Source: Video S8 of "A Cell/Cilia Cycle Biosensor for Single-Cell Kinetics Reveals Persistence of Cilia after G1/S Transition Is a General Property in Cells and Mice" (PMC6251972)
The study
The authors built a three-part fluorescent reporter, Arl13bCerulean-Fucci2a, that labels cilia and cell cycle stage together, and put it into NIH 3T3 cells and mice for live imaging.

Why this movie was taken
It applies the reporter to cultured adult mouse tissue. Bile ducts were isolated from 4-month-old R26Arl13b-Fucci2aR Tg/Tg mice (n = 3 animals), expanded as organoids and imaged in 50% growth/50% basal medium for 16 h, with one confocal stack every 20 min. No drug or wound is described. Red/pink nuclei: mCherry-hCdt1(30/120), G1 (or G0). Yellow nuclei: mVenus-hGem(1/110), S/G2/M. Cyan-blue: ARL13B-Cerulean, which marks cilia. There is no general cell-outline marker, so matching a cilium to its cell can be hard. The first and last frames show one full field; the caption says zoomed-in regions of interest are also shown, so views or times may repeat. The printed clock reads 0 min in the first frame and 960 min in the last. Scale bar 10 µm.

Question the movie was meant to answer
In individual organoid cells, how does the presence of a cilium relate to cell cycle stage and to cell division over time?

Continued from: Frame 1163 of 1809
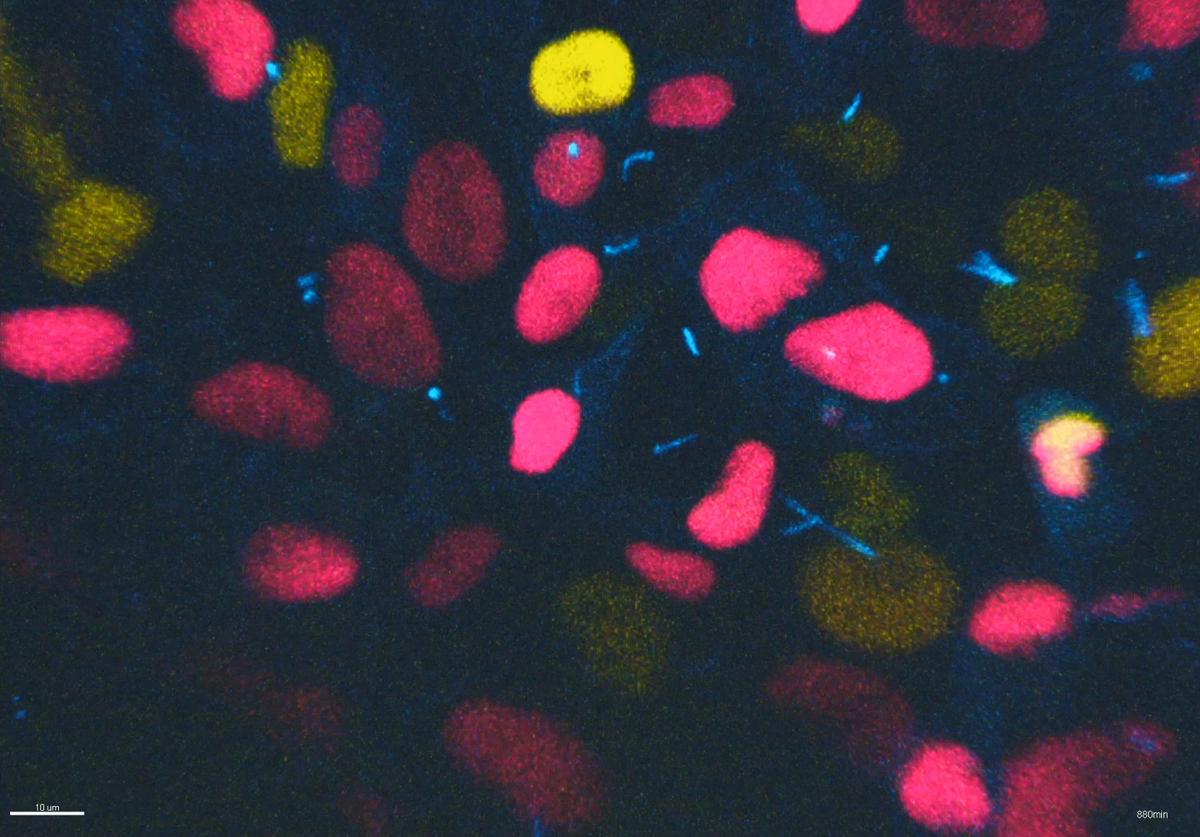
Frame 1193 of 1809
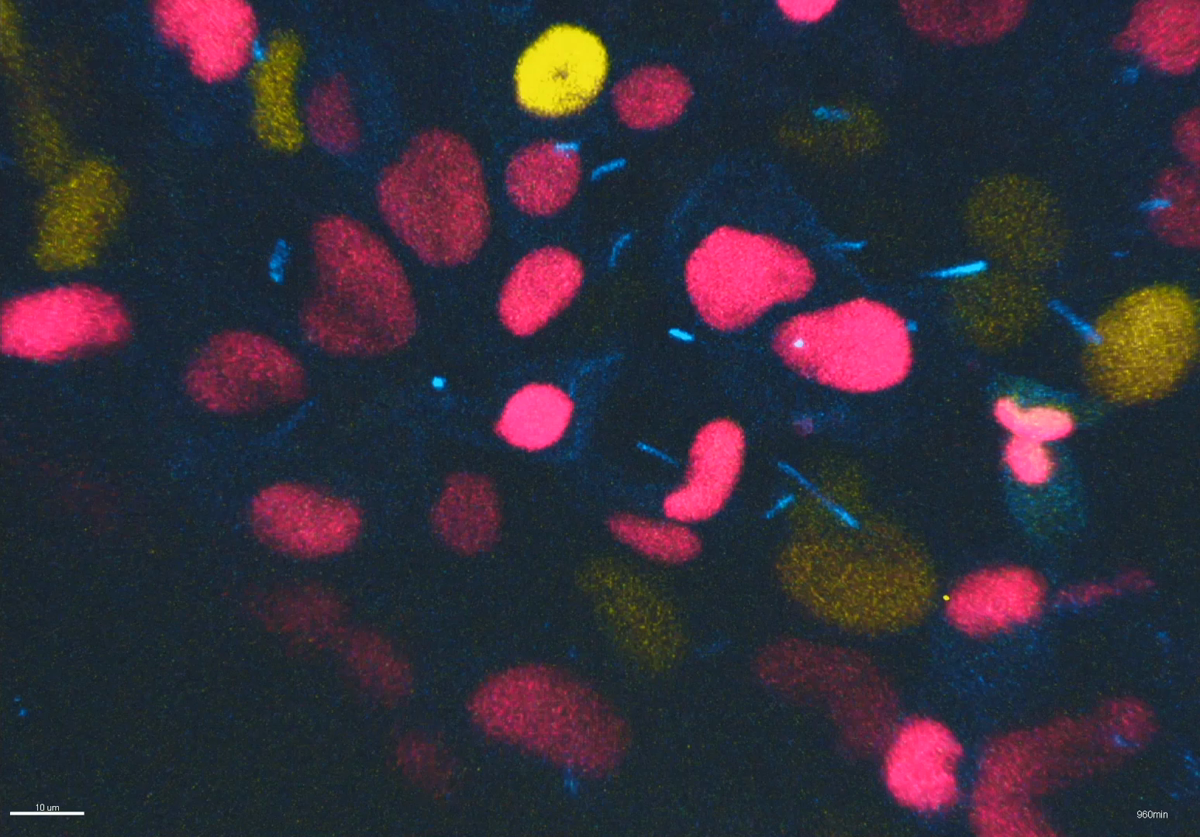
The persistently double-positive cell is probably dying. Between 900 and 920 min hGem drops sharply in its nucleus while the surrounding ARL13B-channel haze gains hGem signal, suggesting that the reporter leaked into the cytoplasm through a failing nuclear envelope. The hCdt1 signal stays in bright, irregular lobes, as in condensed, fragmenting chromatin. Mitotic entry would also disperse hGem, but such bright hCdt1 and the lobes' persistence for 40 min without separating fit it poorly.

The arrowed pair ends the recording in G1, with no hGem. The spots beside the dimmer nucleus resolve into a rod about 6 µm long, supporting a re-formed cilium seen partly end-on before, though ownership remains unproven.

No other cell visibly divides or changes phase. ARL13B beside the two touching hGem nuclei closes from a fan into one straight rod, and another rod reaches the peripheral hGem nucleus's edge, so cilia plausibly persist in some S/G2 cells.

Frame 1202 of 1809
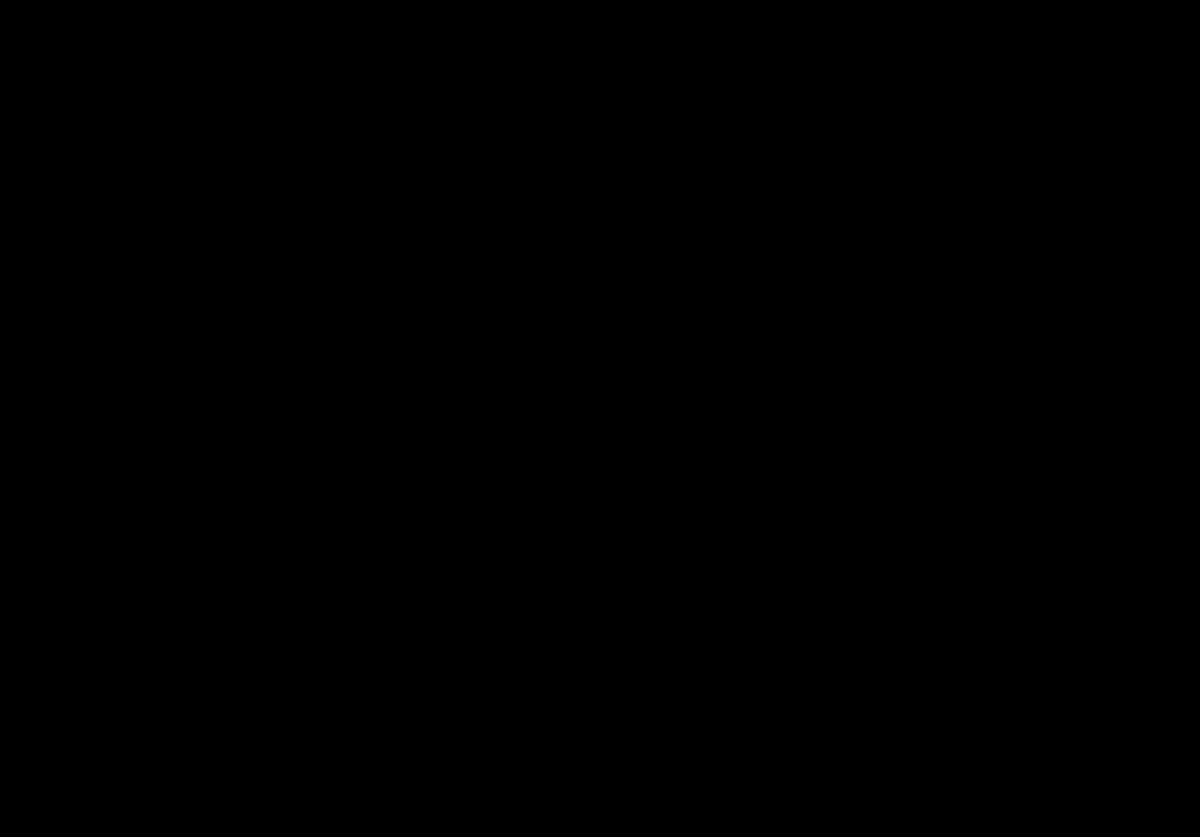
The organoid shows no new biology here: its cells hold at 960 min with nuclei and cilia unchanged, and the picture then cuts to black. All three reporters vanish together, even in the brightest hCdt1 and hGem nuclei, so this is an edit between views rather than reporter degradation, cilium loss or cell death.

This region's recording therefore ends with the arrowed pair still in G1 or G0, and the cilium's owner beside the dimmer nucleus still unproven. I earlier called that cilium's return late in G1, but neither cell reached S phase, so the movie shows only that it came about six hours after the probable division. In the probable mother the order is clearer: ARL13B was lost between 220 and 240 min, before hGem dispersed between 240 and 260 min.

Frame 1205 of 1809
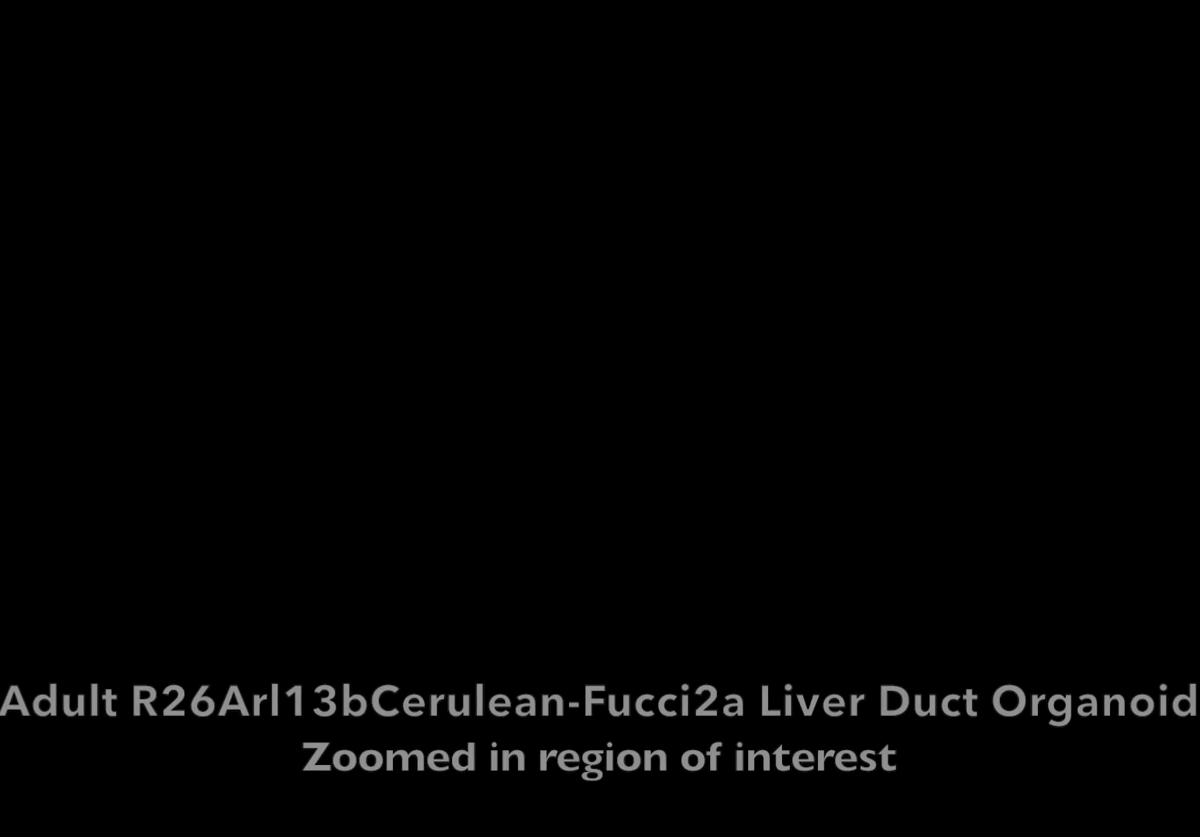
No cell is in view here, so the organoid's biology stands where the last recording left it. A title announces a zoomed-in region of interest of the adult liver duct organoid, most likely another part of the same organoid, because the cells just shown were already an enlarged region.

If so, the same 960 min will run again over partly different cells. A mitosis seen in cells already followed would be the same event, but one in cells outside the previous view would be a new case. The giant hGem-positive cell is the obvious one to follow, because its fate was unclear. Enlargement still cannot add cell outlines or fill the 20 min gaps between stacks, so cilium ownership and the fastest steps of mitosis may remain inferred.

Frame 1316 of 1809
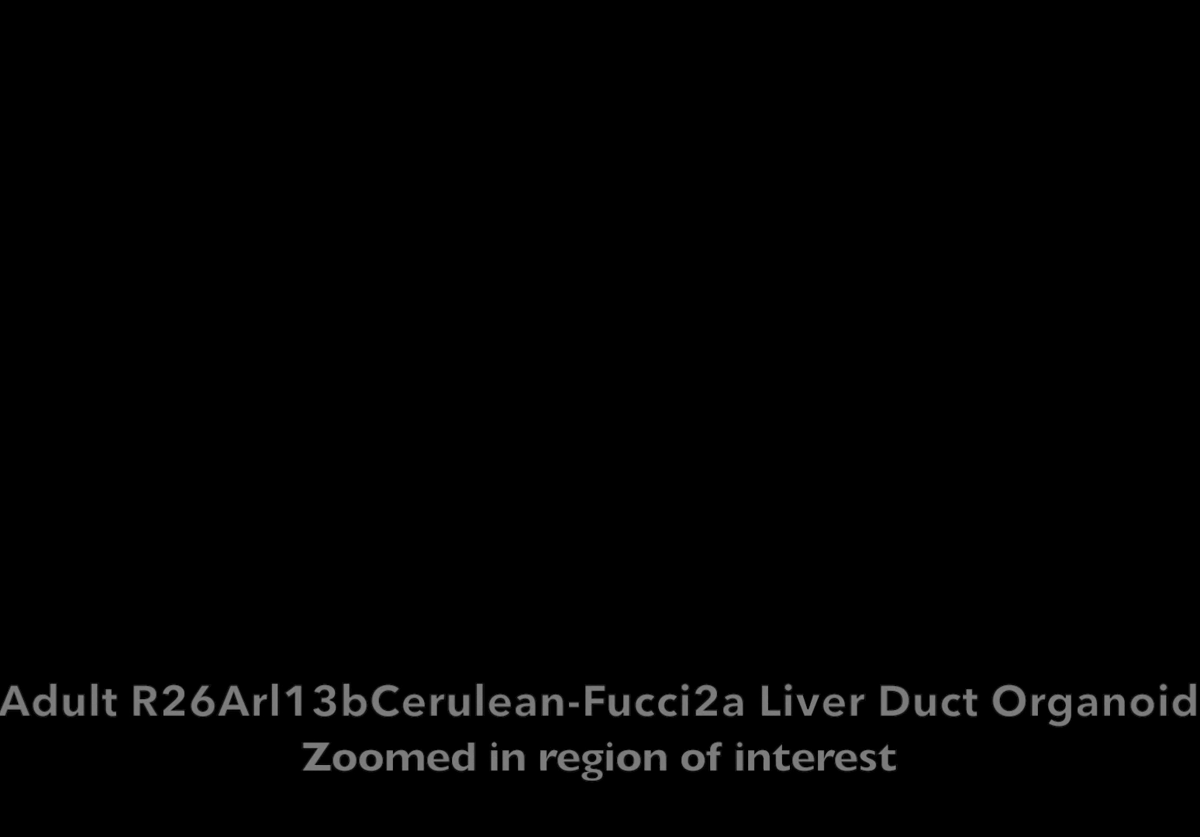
No organoid cells appear in this interval: the title for the zoomed-in region simply stays on screen and starts to fade, so no biological time passes and no reading of hCdt1, hGem or ARL13B changes.

The first region placed cilium loss in one probable mother about one 20 min step ahead of hGem dispersal. A single cell cannot show whether that order is general, so the useful test in another region is a second division: whether ARL13B disappears while hGem is still confined to the nucleus, and whether one or both daughters later gain a rod that keeps its place beside an hCdt1 nucleus as neighbours move.

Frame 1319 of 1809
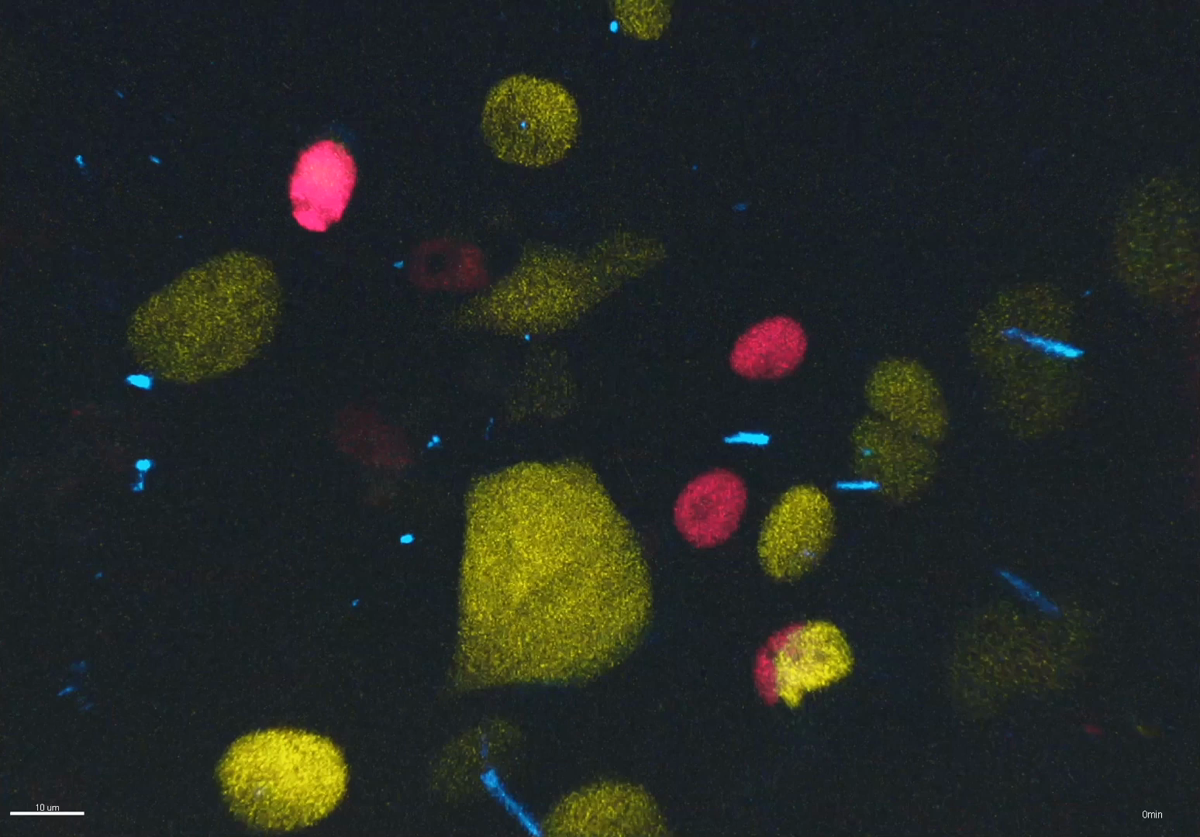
The organoid is back at 0 min in a second enlarged region that overlaps the first, shifted about 40 µm across the organoid and showing more cells on its far side. Cells already followed will be replayed, but those newly in view may add cases.

The starting state again shows why cilia and cell cycle phase must be followed cell by cell. The large hGem-positive nucleus, the first region's probable mother, has a compact ARL13B structure at its edge, consistent with a cilium kept into S/G2. A rounder hGem nucleus has an ARL13B spot over its centre, plausibly a cilium seen end-on, while two rods about 5 µm long lie between hCdt1 and hGem nuclei and could belong to either. The giant cell's hGem spreads to an angular border crossed by a faint darker band. This still suits mitosis, with neighbours constraining rounding, but a single time point cannot exclude a polyploid nucleus.

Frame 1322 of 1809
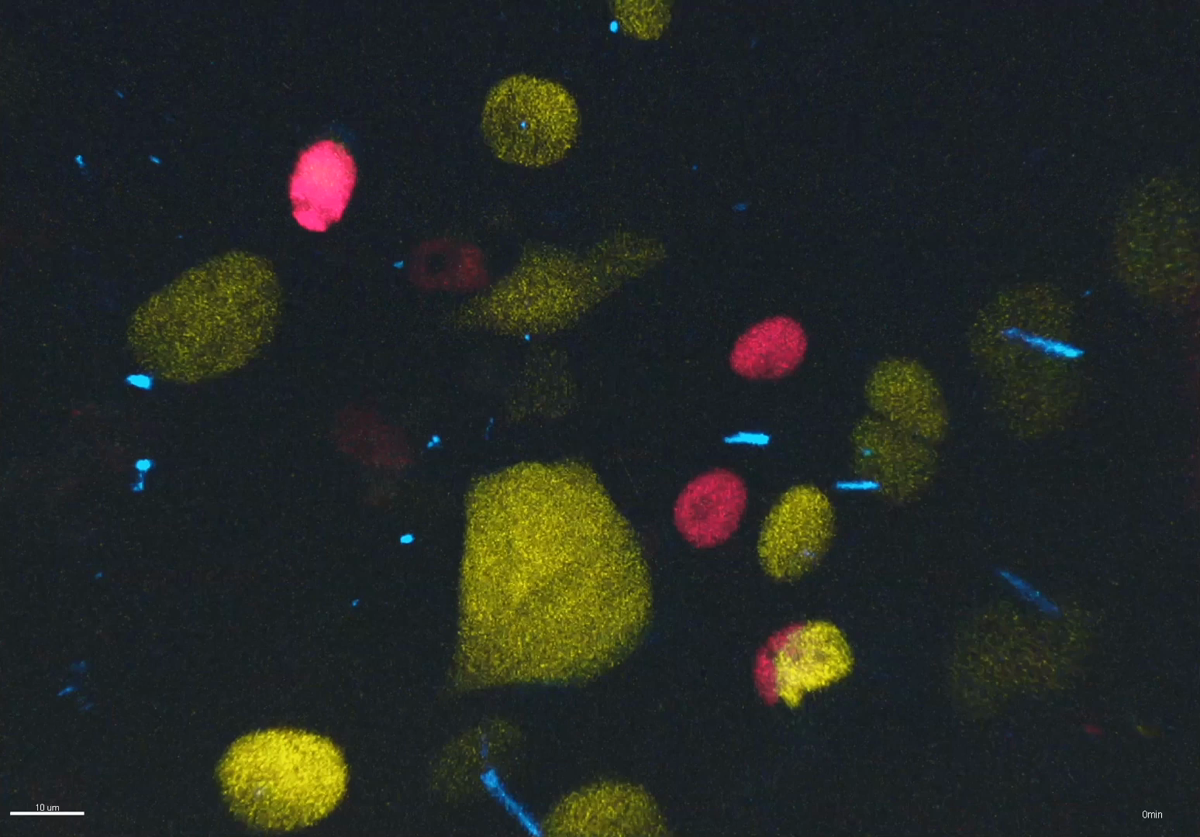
The organoid has not moved on: the clock still reads 0 min, and every nucleus and cilium keeps its place, shape and brightness, so no cell is gaining or losing hCdt1, hGem or ARL13B.

The held time point does give a baseline for the first region's probable mother cell. Its hGem fills a smooth oval with a clear border, so the nuclear envelope is probably intact and the cell is in S or G2 rather than mitosis. The compact ARL13B structure touches that border, fitting a cilium not yet resorbed, although a neighbour could own it. The giant cell differs, with hGem reaching an angular outline that looks more like a whole cell than a nucleus. That contrast modestly favours mitosis there, but the still image cannot rule out a polyploid nucleus.

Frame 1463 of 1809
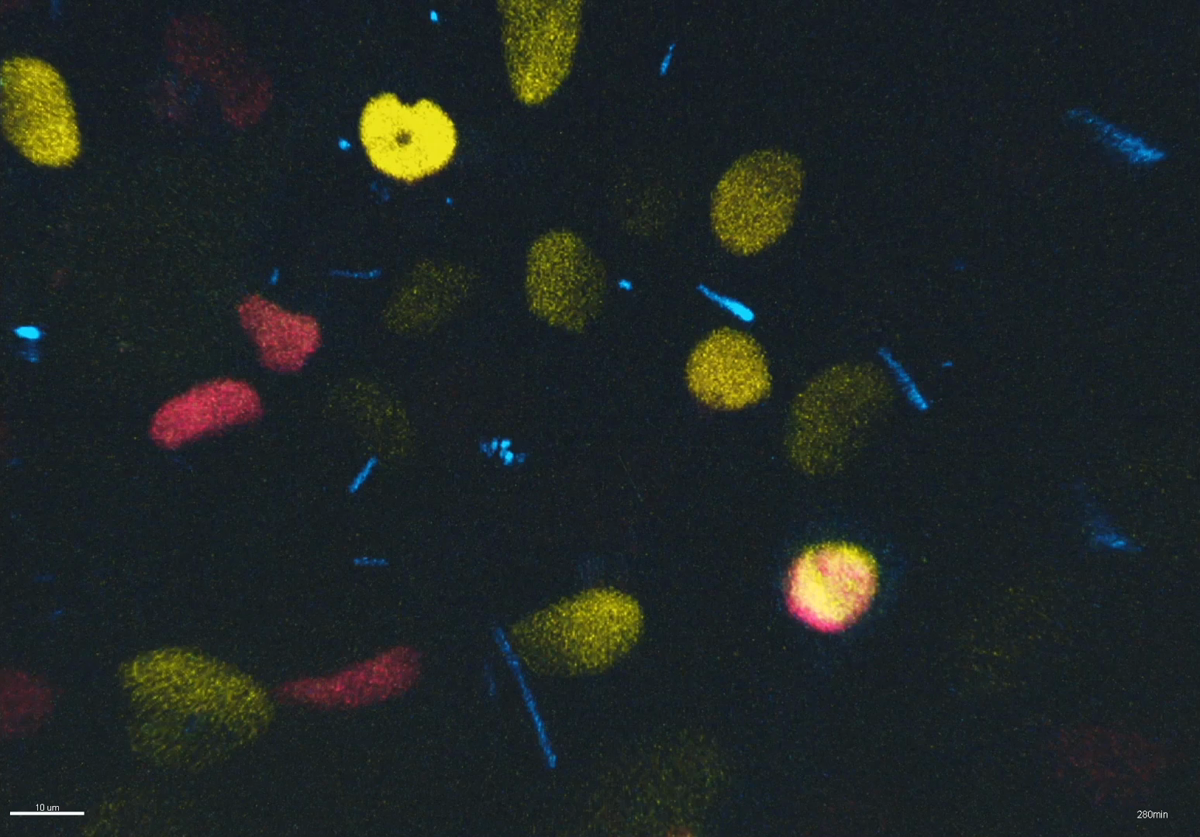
Two neighbouring cells cross from G1 into S nearly in step, with ARL13B rods kept between them. In this region's first 280 min, both nuclei are hCdt1-positive to about 140 min, gain hGem from about 160 min, and are mainly hGem-positive by 280, probably as hGem stabilises and hCdt1 is degraded. They may be sisters. The rods open into a V, fold and reopen, suggesting two reorienting cilia retained through S entry, though either cell could own both. The nucleus with the central hole makes the same switch earlier.

The giant cell, which the authors' arrow marks, still fills its outline with hGem at 20 min and is almost gone by 40 min. Other hGem nuclei dim too, but only to about 15 to 40% of their starting signal, so mitotic exit is the likelier explanation; no daughters are visible yet.

In the probable mother followed in the first region, ARL13B is present at 220 min and absent at 240 min, while hGem still fills a compact nucleus; hGem then spreads to a faint haze by 260 to 280 min. That supports cilium loss shortly before nuclear envelope breakdown, although a 20 min gap and fluctuating focus limit the precision.

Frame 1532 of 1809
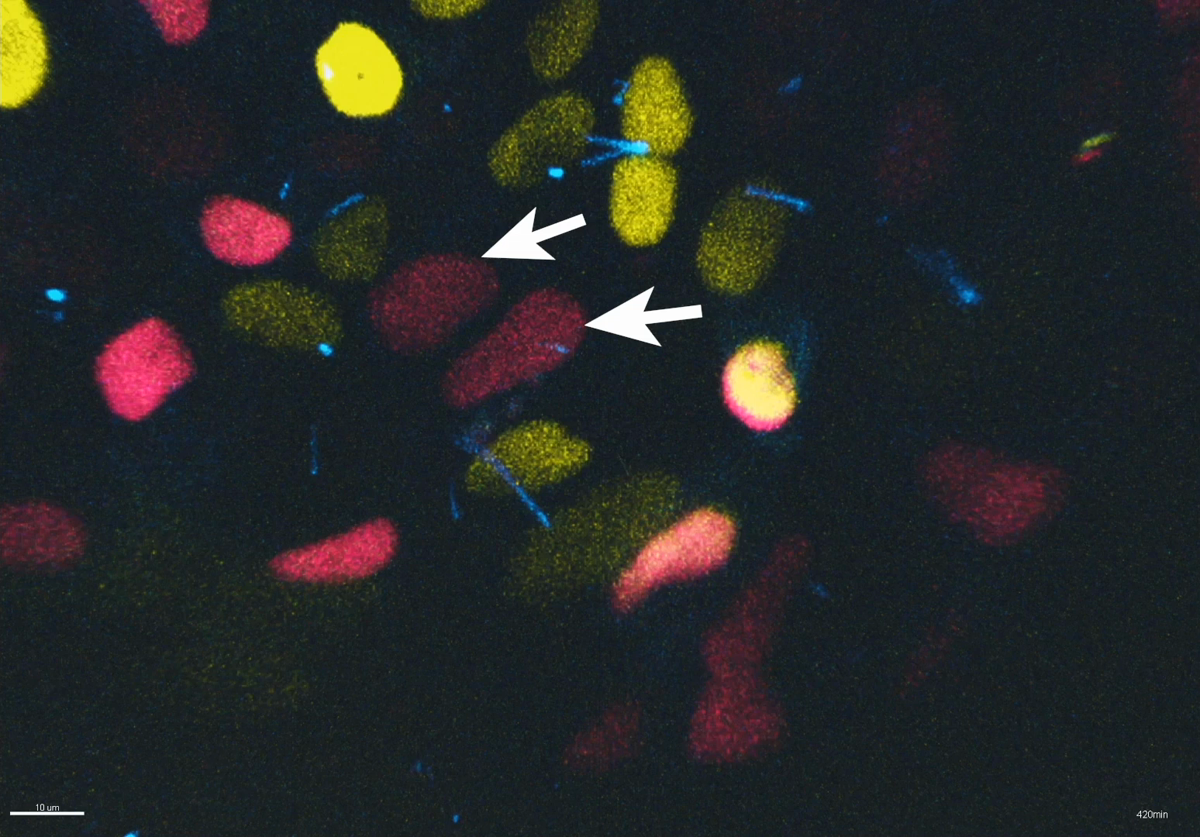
The two newly arrowed cells are probably sisters building up hCdt1 in early G1. At 280 min neither nucleus is detectable; two faint hCdt1 nuclei emerge side by side by about 320 min and brighten steadily to 420 min without hGem. The authors' earlier arrow marked the giant cell, so this pair is probably its daughters, which favours mitosis over a polyploid nucleus there. The lineage is still unseen between about 40 and 300 min, when the daughters' reporters would both be low.

From about 360 min a short ARL13B streak stays with the lower sister, plausibly a new cilium, while the upper one has none clearly assigned.

The two hGem cells that switched together come to touch, their hGem rises, and the paired rods keep folding and opening between them, so these S/G2 cells probably remain ciliated. The lower-left cell's compact hGem disperses between 380 and 400 min into a faint haze much wider than its nucleus, again fitting nuclear envelope breakdown; a separate dim hGem nucleus beside it stays put.

